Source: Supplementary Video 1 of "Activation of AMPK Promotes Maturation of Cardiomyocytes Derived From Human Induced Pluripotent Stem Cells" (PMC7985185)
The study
The authors differentiate human induced pluripotent stem cells (hiPSCs) towards cardiomyocytes in a dish and test how the energy-sensing kinase AMPK, manipulated with the drug AICAR, affects the cells' structure, mitochondria and metabolism.

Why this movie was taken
It is part of the basic description of the differentiation protocol, before any AICAR was given. hiPSCs on Matrigel-coated plates received the GSK-3 inhibitor CHIR99021 (days 0-2), then the WNT inhibitor IWP2 (days 3-5), in RPMI 1640 with B27 minus insulin; from day 7 the B27 contained insulin. This is day 8, before the lactate purification and replating steps. Single panel, greyscale transmitted-light view with no fluorescent marker; the exact optics are not stated. Scale bar 1000 µm. No clock is printed, and the frame interval and playback speed are not stated; many frames are repeats (about 38 distinct of 136). The paper does not identify the darker patches.

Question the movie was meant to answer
What does the culture look like and how do the cells behave at this stage of differentiation; is there any movement, and if so, where and with what timing?

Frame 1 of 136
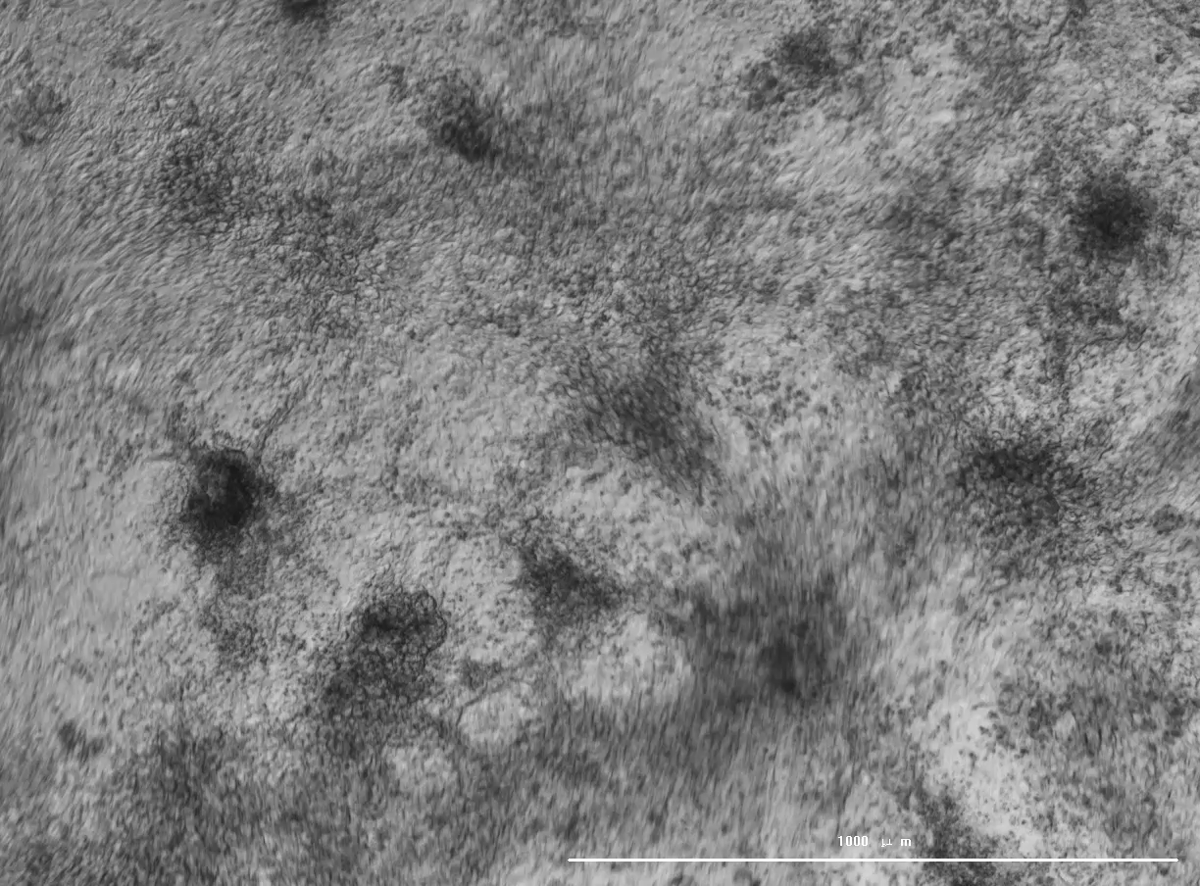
This is a confluent, multilayered culture of human iPSC derivatives on day 8 of a cardiac protocol. GSK-3 inhibition by CHIR99021 first stabilised β-catenin to push the cells toward mesoderm, then IWP2 blocked WNT secretion to steer that mesoderm toward the heart lineage. In other hiPSC cultures, spontaneous beating commonly starts around days 7 to 10. Immature cardiomyocytes depolarise on their own, Ca2+ enters and is released from internal stores, sarcomeres shorten, and gap junctions pass the excitation to neighbours. The movie asks whether this culture has reached that stage, and whether any beating is local or shared across the sheet.

At this moment the cells form a nearly continuous sheet with denser patches, roughly 100 to 300 µm across, that transmit less light, most likely because the cells are piled up there. Whether these patches are cardiomyocytes, other lineages or partly dying cells cannot be read from contrast alone, and lactate selection has not yet removed non-cardiac cells. Cell outlines are crisp around some clumps but drawn into streaks around the central-lower patch and along one edge of the field. Those streaks could be aligned cells, tissue out of focus, or tissue caught moving during the exposure; a single frame cannot show contraction, so later frames must decide.

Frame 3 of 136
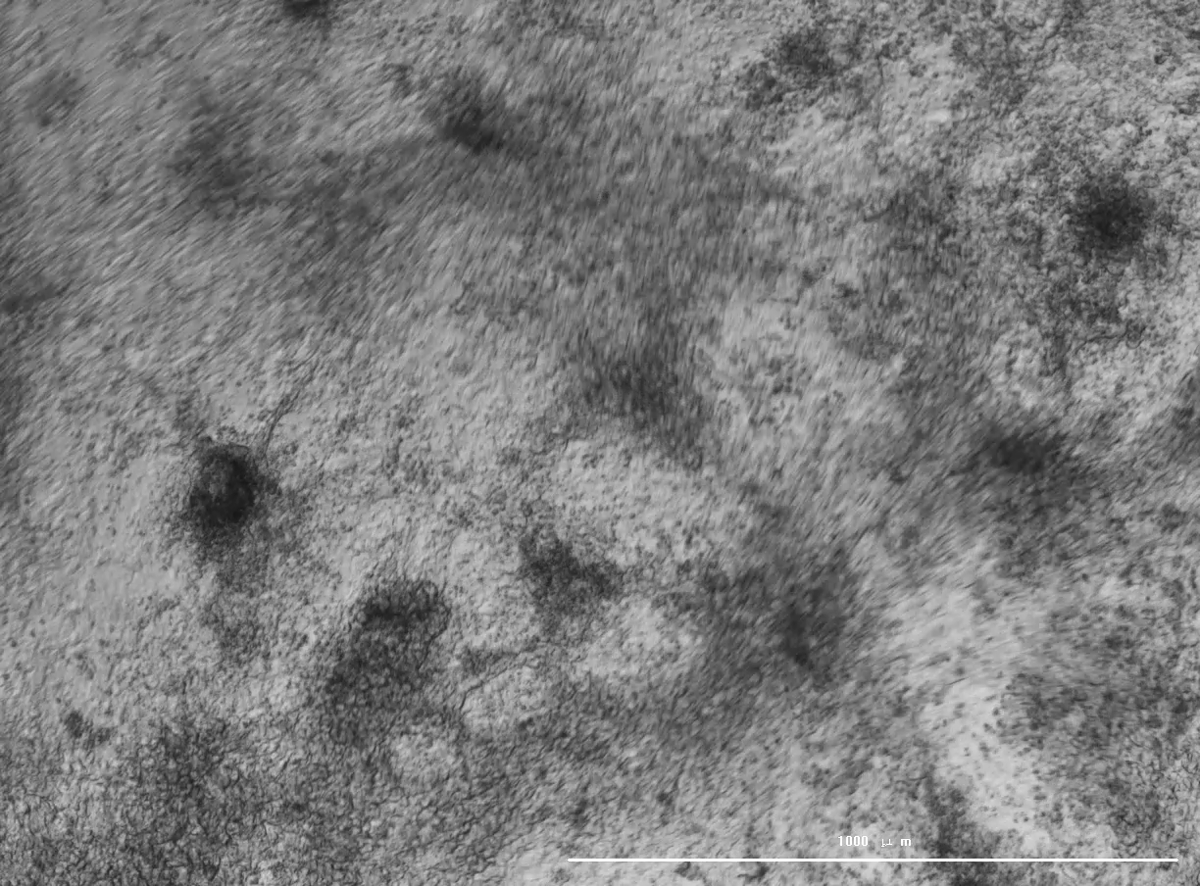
The sheet is moving as linked tissue, most likely because cardiomyocytes in it are contracting. The central-lower patch shifts by roughly 50 µm toward the upper part of the field, and the central and right-hand patches shift less in the same general direction. The dense clump on the left and the upper-right patch barely move, so whole-dish drift cannot explain this.

The streaking has also relocated. Cells at the lower left are now crisp, while the upper-left and right-hand patches, sharp before, are smeared. That settles most of the earlier question: much of the streaking is motion blur during exposure, not fixed cell alignment or defocus.

Different regions are therefore moving at different moments. Excitation spreading through gap junctions could cause this, but so could passive non-cardiac cells being dragged by contracting neighbours. Relaxation after an earlier beat is also possible; one interval cannot give the phase or rhythm.

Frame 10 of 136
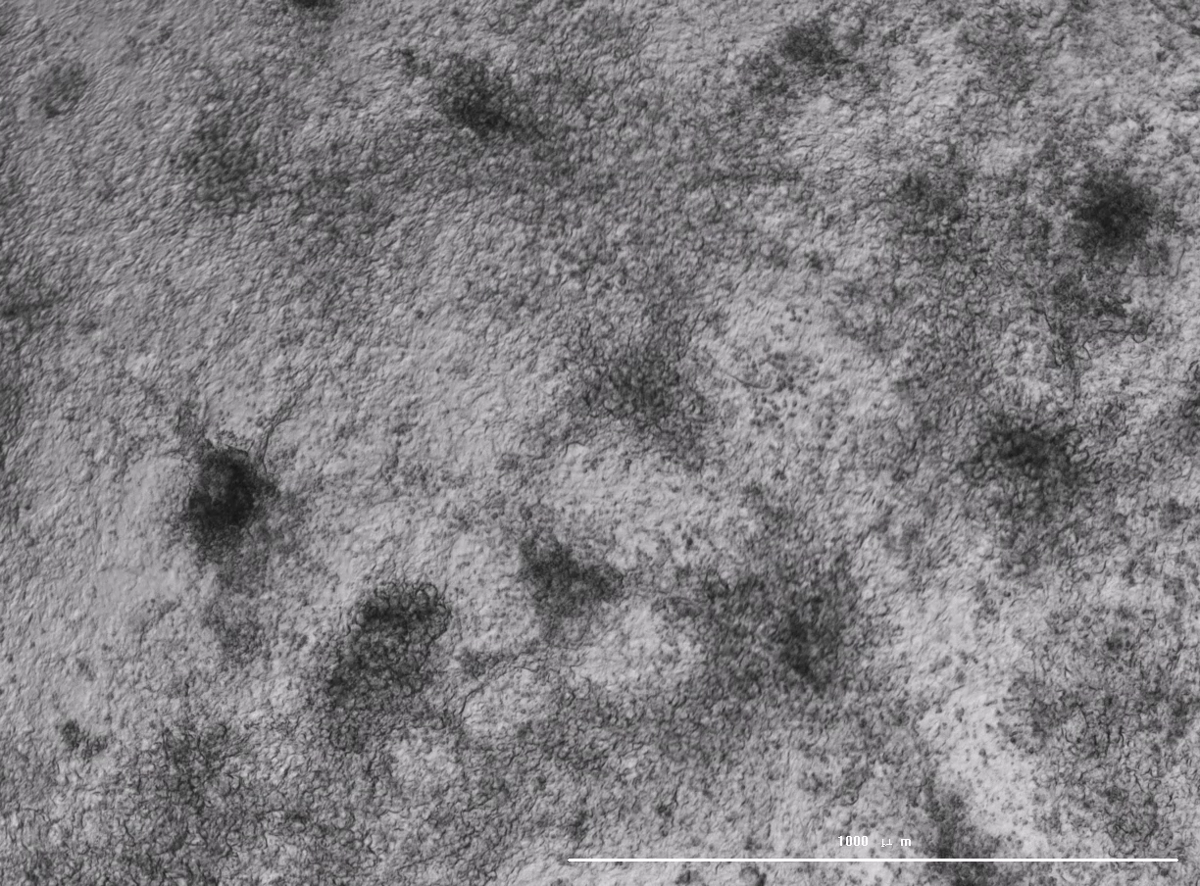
The sheet is coming off its rapid movement, most likely as cardiomyocytes relax between beats, but it does not simply stop. The central-lower patch first travels a little further toward the upper part of the field, about 13 µm, and then creeps slowly back the other way by some 20-25 µm, with cell outlines crisp throughout. Upper-left tissue does the same, moving about 30 µm further inward and then easing back by about 15-20 µm. Cells in the upper region regain sharp outlines slightly later than those at the right-hand patch.

A fast displacement followed by a slow, decelerating return suits recoil from a beat already under way at the start. At this scale viscosity outweighs inertia, so tissue cannot swing past its rest position by momentum. The slow return therefore probably means that neighbouring tissue is still letting go of its own pull, or that stretched cells and matrix are relaxing viscoelastically. A held contraction remains possible until the next beat shows which position the tissue leaves.

In cardiomyocytes generally, SERCA and Na+/Ca2+ exchange lower cytosolic Ca2+ and cross-bridges detach; none of this is measured here. Loss of the streaks without large rearrangement supports motion blur.

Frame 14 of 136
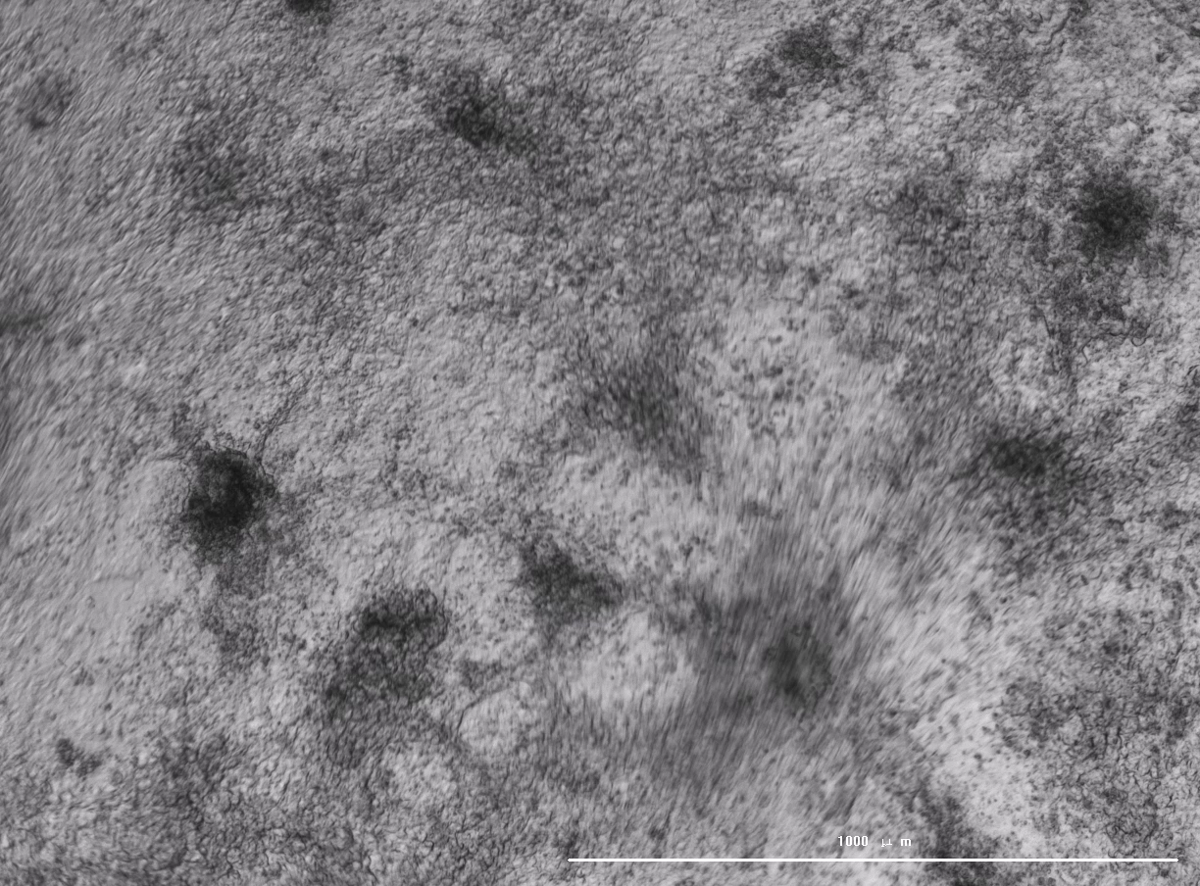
The cardiomyocytes start a new contraction from the slowly settling state, which shows that this state was diastole. The sheet first creeps a few micrometres more, then within one distinct image the central-lower patch jumps roughly 30 µm toward the lower part of the field, reversing the direction of the opening shift. This supports reading that shift as recoil and makes a held contraction unlikely.

Around the patch, motion streaks converge toward its lower side, and tissue just below it moves as far as the patch does, while the central and right-hand patches are drawn only about 10 µm. Lower-left tissue also moves some 20-25 µm toward the lower edge, and its cells nearest that edge are already crisp, so they have probably almost reached the end of their movement. The pull therefore runs along the whole lower margin, and shortening tissue may lie there, beyond the edge, or just below the patch. Cells along the left margin and at the upper left smear and shift 10-20 µm outward, while the left clump and upper-right patch stay crisp.

Fast gap-junctional conduction or a common pull could link these regions; independent pacemakers coinciding by chance remain possible.

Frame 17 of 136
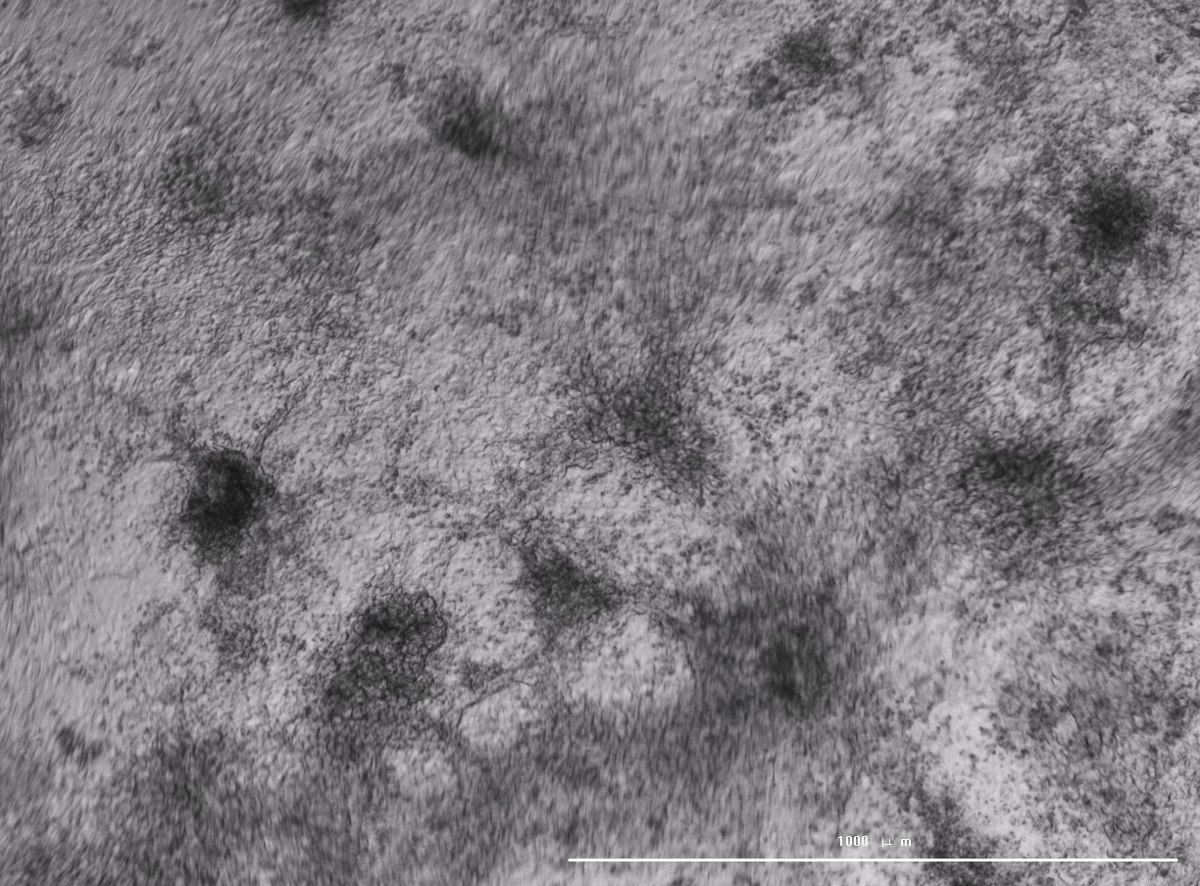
The contraction now carries the upper and right-hand sheet while the lower margin has already begun to let go. In the next distinct image, cells in the upper centre and at the right margin are drawn into streaks and move about 20 µm or more in the contracting direction. The right-hand patch shifts roughly 25 µm further toward the lower left. The central patch follows by a similar distance and turns crisp, so it is probably at its turning point. Upper-left tissue moves nearly 30 µm further outward. The central-lower patch moves on by only about 10 µm, so cells there are probably near peak shortening.

The lower-left tissue is streaked too, but it is moving the other way: the small clump there returns by about 25 µm toward the upper part of the field. Relaxation has therefore started along the lower margin before the upper sheet has finished contracting. The left clump still stays put.

Movement therefore has a regional sequence. Excitation delayed by patchy gap-junction coupling among non-cardiac cells could produce it, as could slow mechanical stretching of tissue by earlier-contracting neighbours. In paced hiPSC-cardiomyocyte monolayers of a healthy donor, conduction ran at about 9-11 cm/s [PMC7844414] and would cross this field in roughly 20 ms; the frame interval here is not given.

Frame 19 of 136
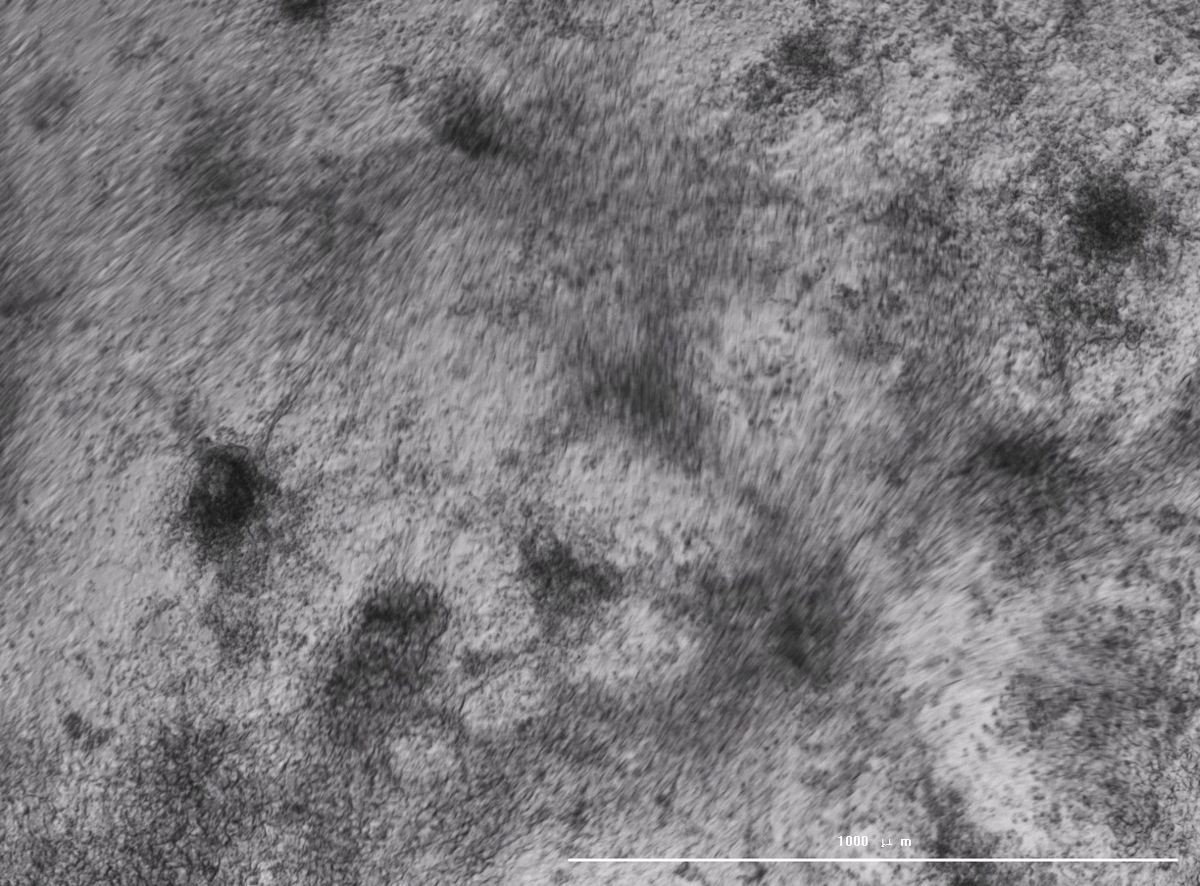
The beating tissue is now relaxing: the central-lower patch recoils roughly 50 µm toward the upper part of the field, more than undoing its jump, and the central patch follows by almost 40 µm and the right-hand patch by about 25 µm. Streaks fan outward from the central-lower patch, while cells at the left and upper left move about 20-30 µm inward, opposite to their earlier pull. Cross-bridges are probably releasing as Ca2+ falls, letting stretched neighbours and matrix spring back. The left and upper-right clumps hardly move.

Relaxation is also staggered. Lower-left cells are already crisp and far along their return, whereas the upper-left, central and right-hand regions are still moving fast. The dense patch in the upper centre has made almost no net return, and tissue further toward the upper right is still being drawn in slightly, so those regions are only now at their turning point.

This order matches the opening notes, from the streaked central-lower patch to the smeared upper left, about 16 file frames earlier. The repeat favours a consistent activation or mechanical pattern over independent pacemakers coinciding by chance, but the true beating rate remains unknown.

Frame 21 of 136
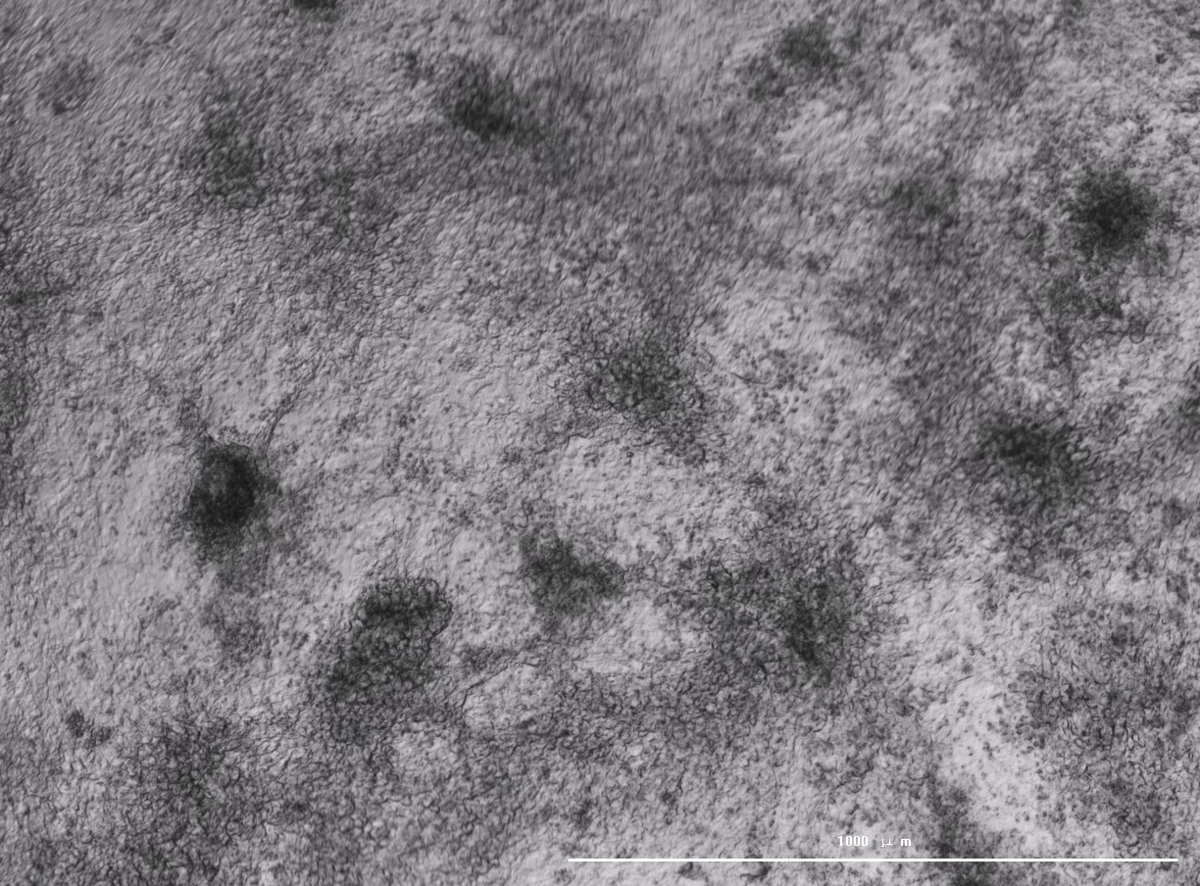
The cardiomyocytes are in late relaxation, which spreads through the sheet from its lower and central parts outward. The central and central-lower patches, heavily streaked a moment ago, now show individual cell outlines after a last shift of about 15-20 µm towards the upper part of the field, and the right-hand patch recoils by a little over 20 µm. The recoil is therefore slowing. It has carried the central-lower patch some 30 µm past the place from which this beat started. Recoil of passive tissue against fluid drag alone should not overshoot, so later-contracting neighbours may be pulling it, or the stretched matrix may not yet have settled.

Upper-left tissue moves a further 35-40 µm inward, and the dense patch in the upper centre now makes most of its return, about 35 µm. Cells there and towards the upper right remain obliquely smeared, including some that were crisp in the previous image, so the upper right is not simply inert; it joins late. Later repolarisation there, following later activation, would explain this, but so would passive tissue being tugged by recoiling neighbours. The same upper-region lag followed the opening recoil, so the staggered relaxation looks reproducible.

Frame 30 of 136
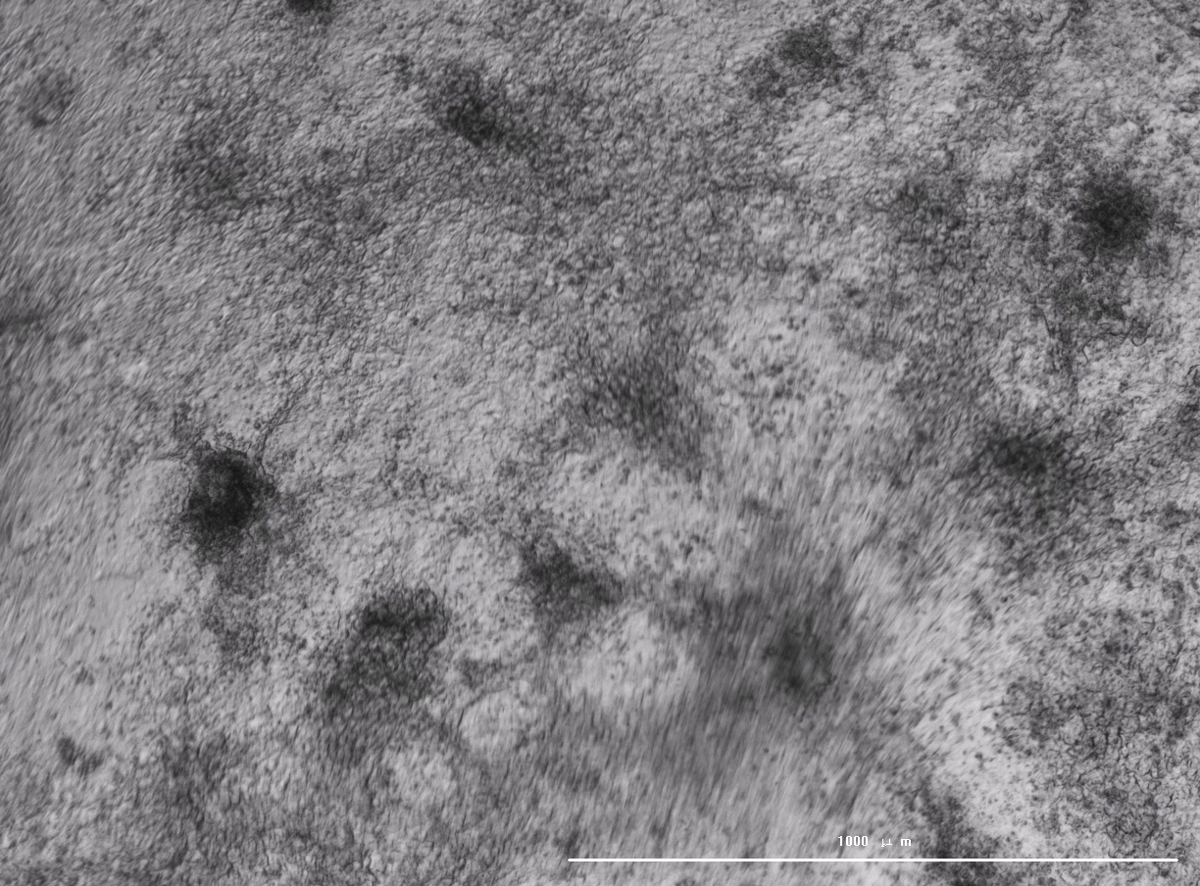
The cardiomyocytes fire a new beat after a full diastolic interval. During that interval cells are crisp nearly everywhere, but the sheet is not motionless: the central-lower patch creeps almost 30 µm back toward the lower part of the field, ever more slowly, and upper-left tissue drifts outward by about 25 µm. Both have thereby returned to where they stood just before the last beat. This slow drift probably reflects viscoelastic settling, or the late release of tissue elsewhere that had pulled them beyond that point.

Then, in one distinct image, the central-lower patch jumps about 20 µm further the same way. Streaks converge on it, and the central patch is drawn about 10 µm. Lower-left tissue jumps as far as the patch itself, about 20 µm, and upper-left and left-margin cells smear and shift 10-15 µm outward, while the left clump and upper-right patch stay sharp. This is the same map of movement as at the last onset, about 16 file frames ago, matching the spacing of the two recoils. Regions starting together again make coincident independent pacemakers less likely and favour shared, electrically coupled excitation, though mechanical linkage remains possible.

In immature cardiomyocytes generally, slow inward currents and Ca2+ cycling depolarise the membrane during such pauses; here, that automaticity is inferred from the regular restart.

